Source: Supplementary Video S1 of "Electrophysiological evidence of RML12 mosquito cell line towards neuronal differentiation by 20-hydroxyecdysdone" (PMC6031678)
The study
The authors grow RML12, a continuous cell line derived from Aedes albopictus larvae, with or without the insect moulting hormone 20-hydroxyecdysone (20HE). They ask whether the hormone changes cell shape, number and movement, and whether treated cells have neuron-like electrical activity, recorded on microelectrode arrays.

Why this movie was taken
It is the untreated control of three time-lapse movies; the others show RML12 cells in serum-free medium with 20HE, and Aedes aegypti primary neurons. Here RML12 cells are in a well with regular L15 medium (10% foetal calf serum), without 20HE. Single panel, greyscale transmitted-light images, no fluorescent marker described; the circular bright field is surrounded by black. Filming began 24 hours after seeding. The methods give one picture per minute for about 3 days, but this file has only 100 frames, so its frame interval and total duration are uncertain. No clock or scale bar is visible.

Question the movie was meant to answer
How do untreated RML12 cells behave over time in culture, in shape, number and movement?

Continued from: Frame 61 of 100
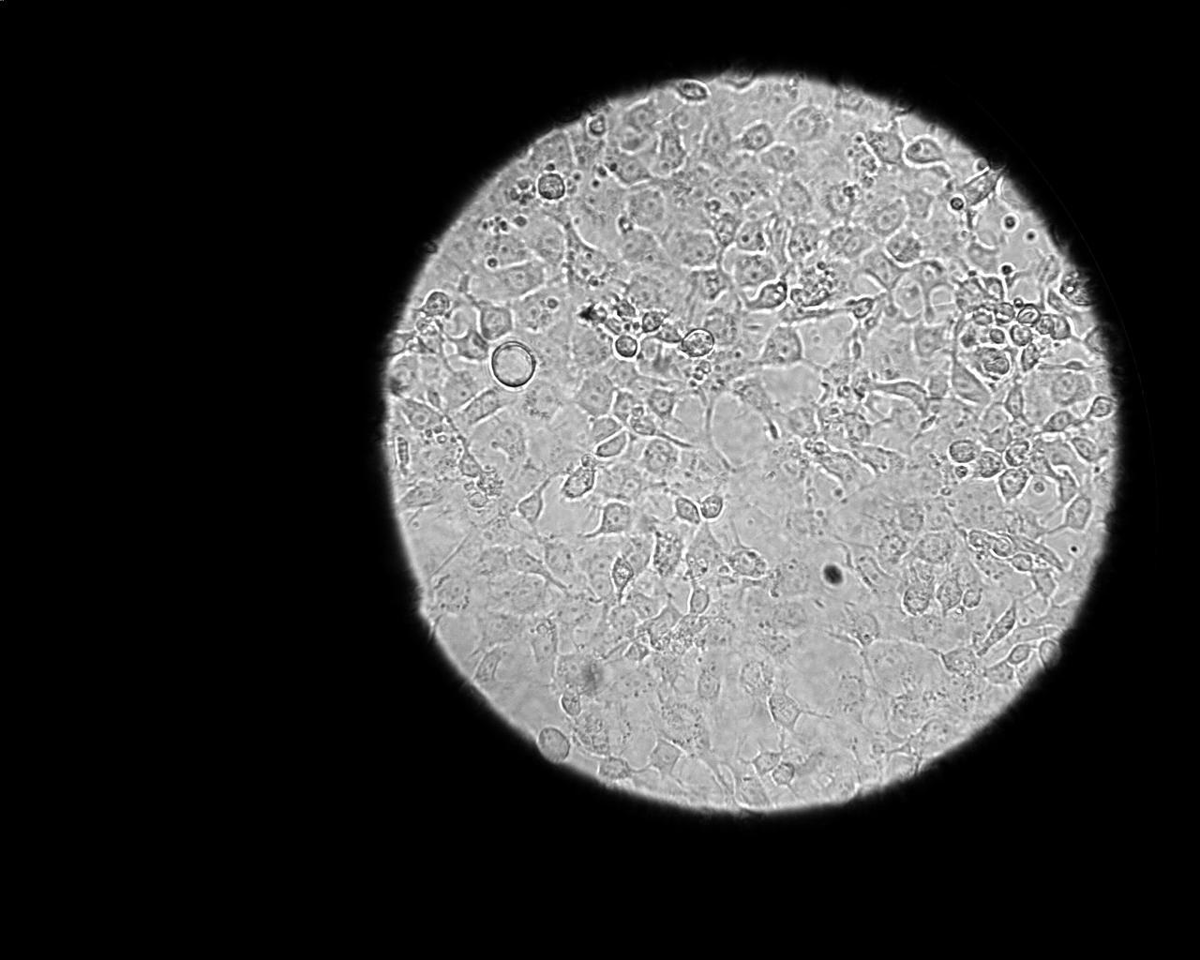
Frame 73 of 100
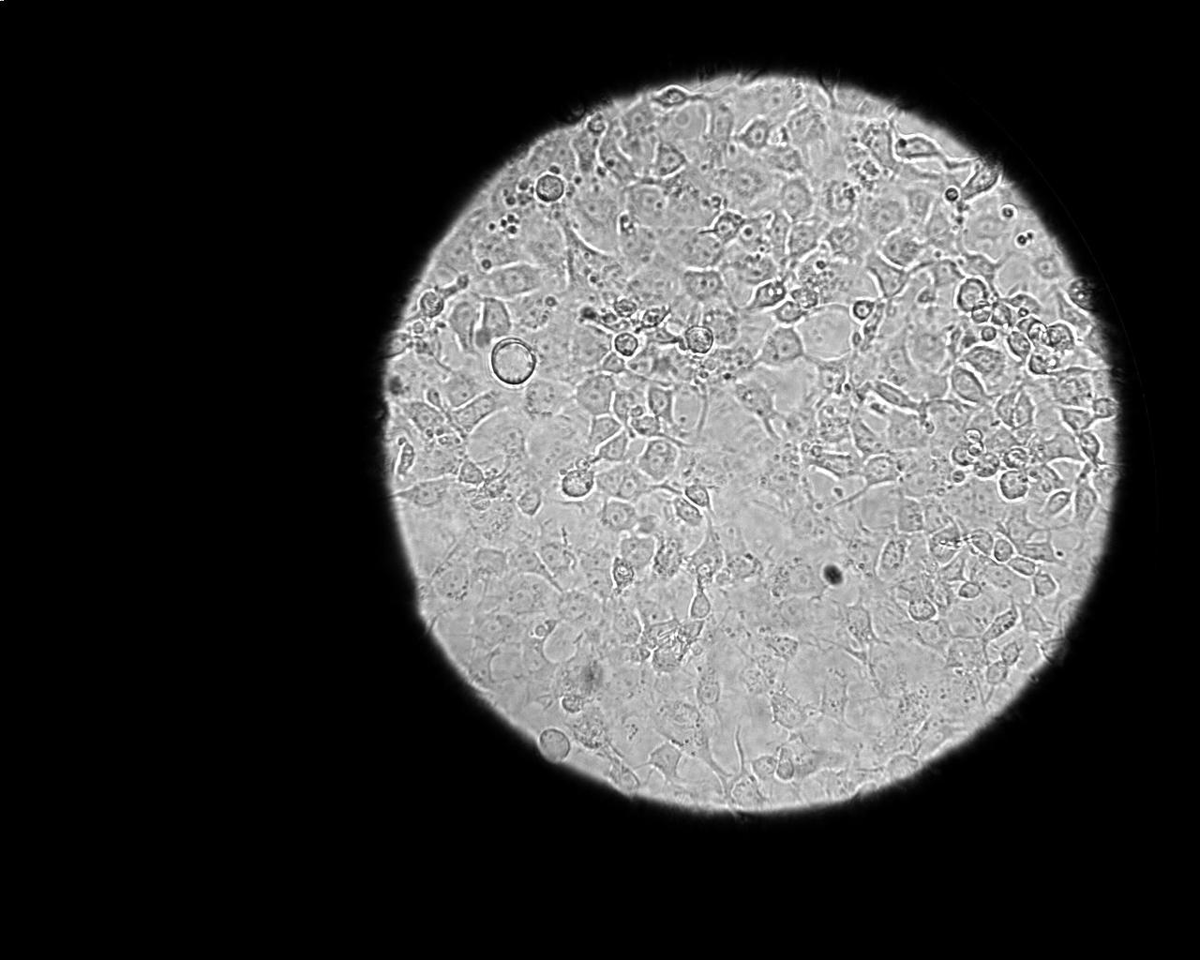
The lower-right division finishes: the two joined bodies separate into two round, touching daughters, each smaller than the parent, and by the end they begin to become polygonal as they regain a grip on the dish. This division takes roughly twice as many frames as the earlier one, about ten from first elongation to two distinct bodies.

Other cells keep exchanging adhesions. Right of the central clearing, the compact cell rounds up, the bead hangs closer beneath it, and a granular neighbour stretches down along its side, while its leftward connection thins as a rounded pale opening forms beneath. The refractile cluster on the right opens from a ball into an irregular chain, and flatter, polygonal cells become distinct below it. Some members have probably shifted from holding one another to holding the dish. At the chain's upper end a large cell draws itself into a ball.

Both daughters of the first division remain spread and polygonal, supporting stable reattachment. Below and left of them, a granular, elongated cell gradually shortens and is nearly round by the end. Both dividing cells were round for many frames before they split, so this one could be entering mitosis, though detachment would look similar. Density is not obviously higher.

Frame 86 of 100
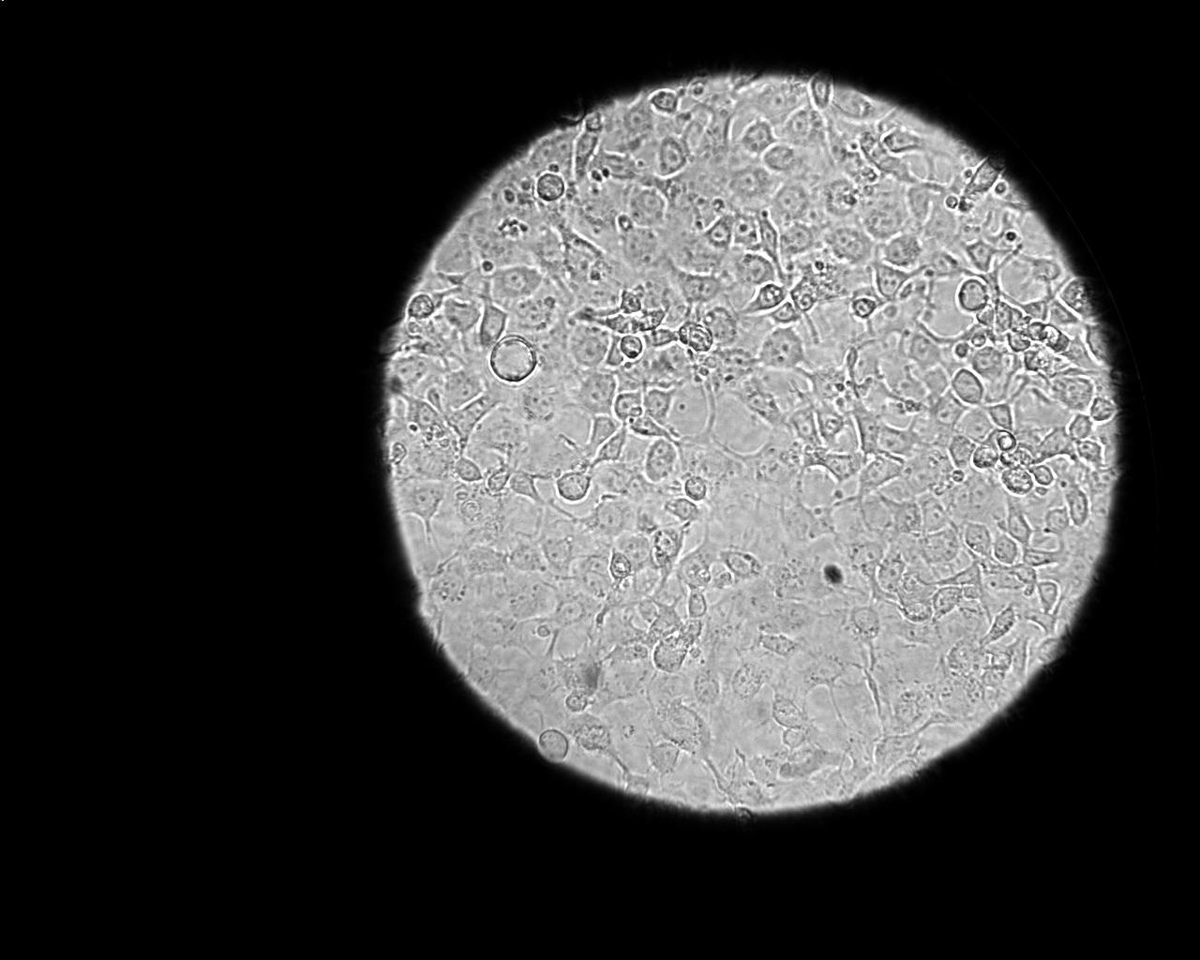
The untreated cells keep breaking and remaking attachments. Right of the central clearing, the bead below the compact cell stretches early into a straight strand, then separates from it and draws downward into a short, beaded remnant. The compact cell stays in place. Probably tension exceeded adhesion at the upper end, although local fragmentation could also leave beads. In the lower field, another cell now has a long, straight process, so processes still arise without added hormone.

The lower-right daughters spread and show nuclei again, so the second division also ends in reattachment. On the right, the lower group of round cells packs more tightly, while the neighbouring upper cluster stays an open chain. A large round cell at that chain's edge becomes smoother and emptier inside, perhaps swelling or vacuolating.

Left of the clearing, the small cells' arms form a connected, branched strand. The rounded granular cell below the first daughters becomes almost circular without splitting, and another large granular cell in the lower field also balls up; either could be preparing to divide, but neither fate is settled. I see no new division in this interval and no convincing net growth.

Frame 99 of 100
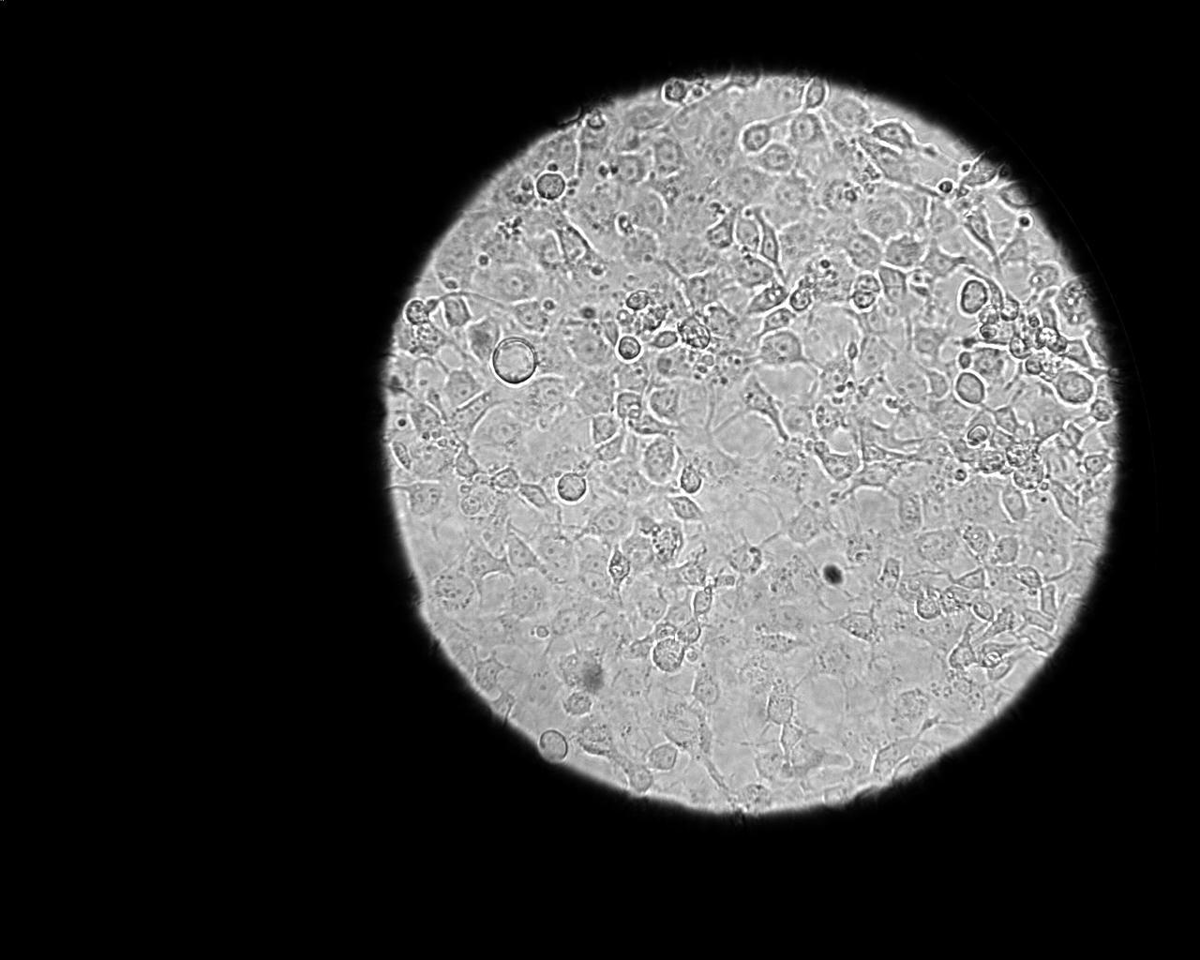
The untreated cells still swap attachments, with little net travel. Near the upper-right pale area, a star-shaped cell narrows into a spindle with a long process toward the refractile chain. Right of the central clearing, a granular cell draws into a wedge with a trailing arm. Meanwhile the long straight process in the lower field separates from its cell, recedes and disappears. Such turnover probably reflects local actin protrusion and adhesion release rather than stable neurite growth.

The clusters change too: the upper-right chain packs more closely, while the lower group loses its distinct round outlines and becomes granular, perhaps through flattening or degeneration. The branched strand left of the clearing gives way to rounded bodies as its cells pull their arms in.

The compact cell right of the clearing gains a touching partner, but it never elongates or narrows at the waist and keeps its size; a granular neighbour rounds up against it, so this is contact and not division. The rounded cell below the first daughters is smoother and circular but unsplit. Across this field, untreated RML12 cells remodel actively and complete only occasional divisions, with no obvious net growth, although I have made no count.

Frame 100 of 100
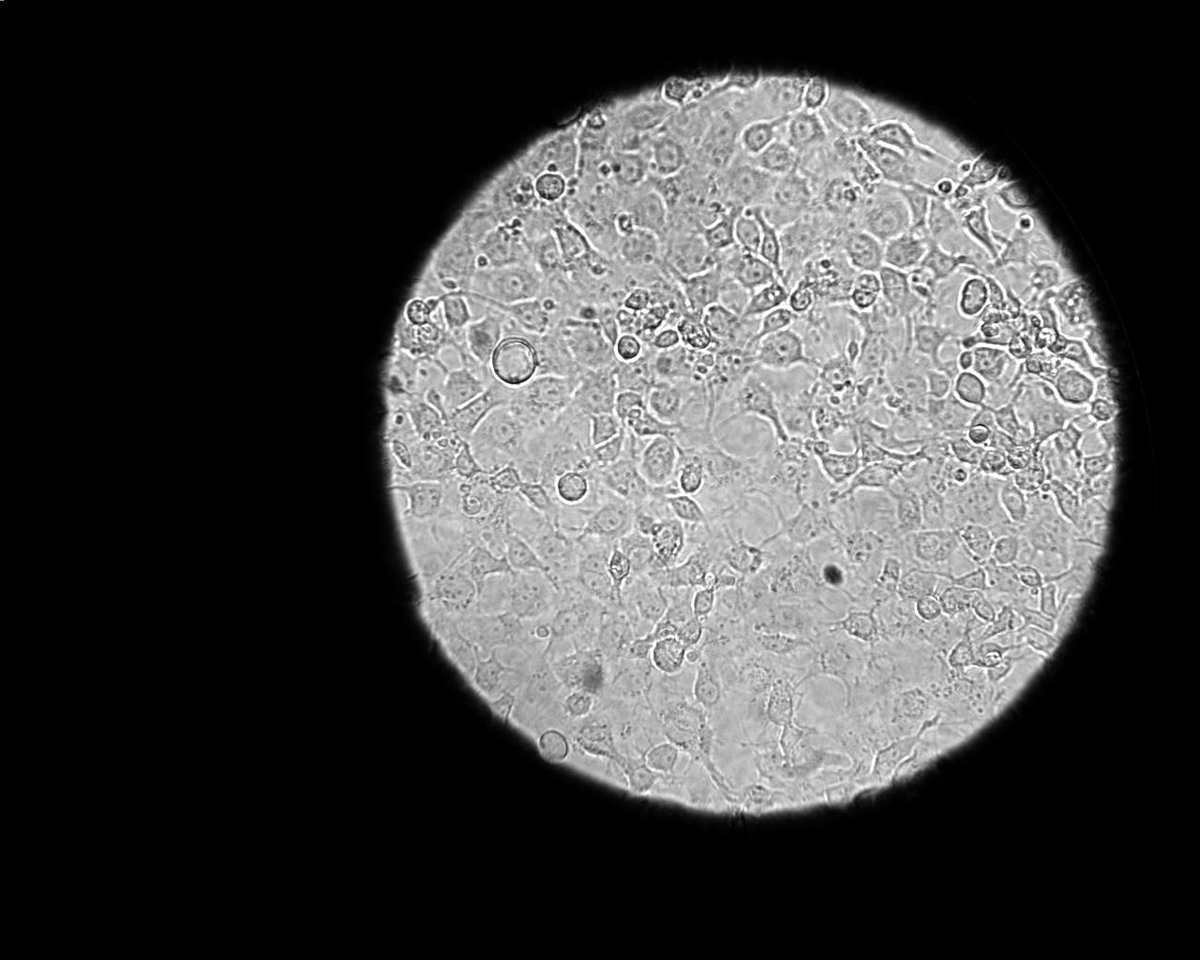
The untreated cells keep their neighbours over this single step, with remodelling concentrated at a few contacts. In the refractile chain on the right, an upper round cell loses its distinct outline, while several members of the lower group regain rounder ones. This weakens my last suggestion that the lower group was degenerating or flattening: at least some of the loss was reversible. Near the upper-right edge, a nucleated cell body becomes clearer beside the pale area, probably by spreading or sliding into view, and the nearby spindle cell keeps its process with only a small change in angle.

The touching pair right of the central clearing persists as two neighbours in contact. The rounded cell below the first daughters is still unsplit, and may yet divide: the first dividing cell stayed round for at least 28 frames before it split.

The two divisions give the best clock. Each takes about five to ten frames from elongation to two bodies, which fits steps of one to a few minutes and a film lasting hours, though this is a guess. The movie ends with active reshaping, little net travel and no obvious rise in density, as expected if it is too short for the population to double.

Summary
RML12 cells hold the dish and each other through adhesions tied to a contractile cytoskeleton, probably mainly actin and myosin, so their shape depends on where they grip and how hard they pull. At frame 1, a day after seeding, they already form a dense, incomplete layer of flat, spindle-shaped, star-shaped and round cells. Through frames 14–27 they spread, narrow and extend fine processes while mostly keeping their neighbours. Two cells divide. Left of the central clearing, a cell round since frame 1 elongates at about frame 29 and is two cells by frame 34; its daughters begin to reattach around frame 50 and are spread by frame 61. Toward the lower right, a rounded granular cell elongates at about frame 54, is two bodies by frame 64, and its daughters are spread by frame 86. Right of the clearing, a cell contracts by frame 50, and a slender arm or neighbour below it stretches, beads and stretches again before drawing away by frame 86. Round cells on the right repeatedly pack and loosen. Remodelling continues at frame 100, without obvious net growth. Elapsed time is unknown, but cleavage within five to ten frames argues for steps of one to a few minutes: in cultured Drosophila cells the furrow closes about 13 to 14 minutes after chromosome separation begins (PMC1894651). The film then covers hours. Three days, at about 43 minutes per step, would make each cleavage last several hours.

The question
The movie answers this partly. Shape is clearest: without added 20HE, cells are mixed in form and change continually, with processes present from frame 1 and many reversible (frames 50, 61, 86 and 99). Movement is mostly local reshaping and short shifts: textured patches followed through the film, with the common displacement at frame 37 removed, end a median of about one fifth of a spread cell's width from where they began. Number is least certain: two convincing divisions (frames 29–34 and 54–64) bring no obvious rise in density, but I made no count, cells may die or leave the field, and a film of hours would be too short to show doubling. The movie alone cannot show a hormone effect, especially since the treated well is also serum-free.

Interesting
First, processes turn over without added hormone. They may be adhesion-anchored arms or retraction fibres rather than neurites. I am confident of the turnover, unsure of their identity. Live actin and tubulin labels, neuronal markers, and wells with serum and 20HE varied separately would test this.

Second, a large round structure on the left has a granular rim at frame 1, loses its internal granules between about frames 30 and 36, and keeps a smooth, empty interior to frame 100. It could be a fluid-filled vesicle, a swollen cell or a droplet. Confidence in its nature is low. Membrane and nuclear dyes with confocal sections would distinguish these.

Third, rounding often outlasts what one would expect of a quick mitosis. The first dividing cell was round for at least 28 frames before it split, and the granular cell below its daughters is round from about frame 73 to 100 without splitting. The second could be in mitosis, detaching or stressed. The persistence is clear, the cause is not. A live histone label with a death dye would separate them.

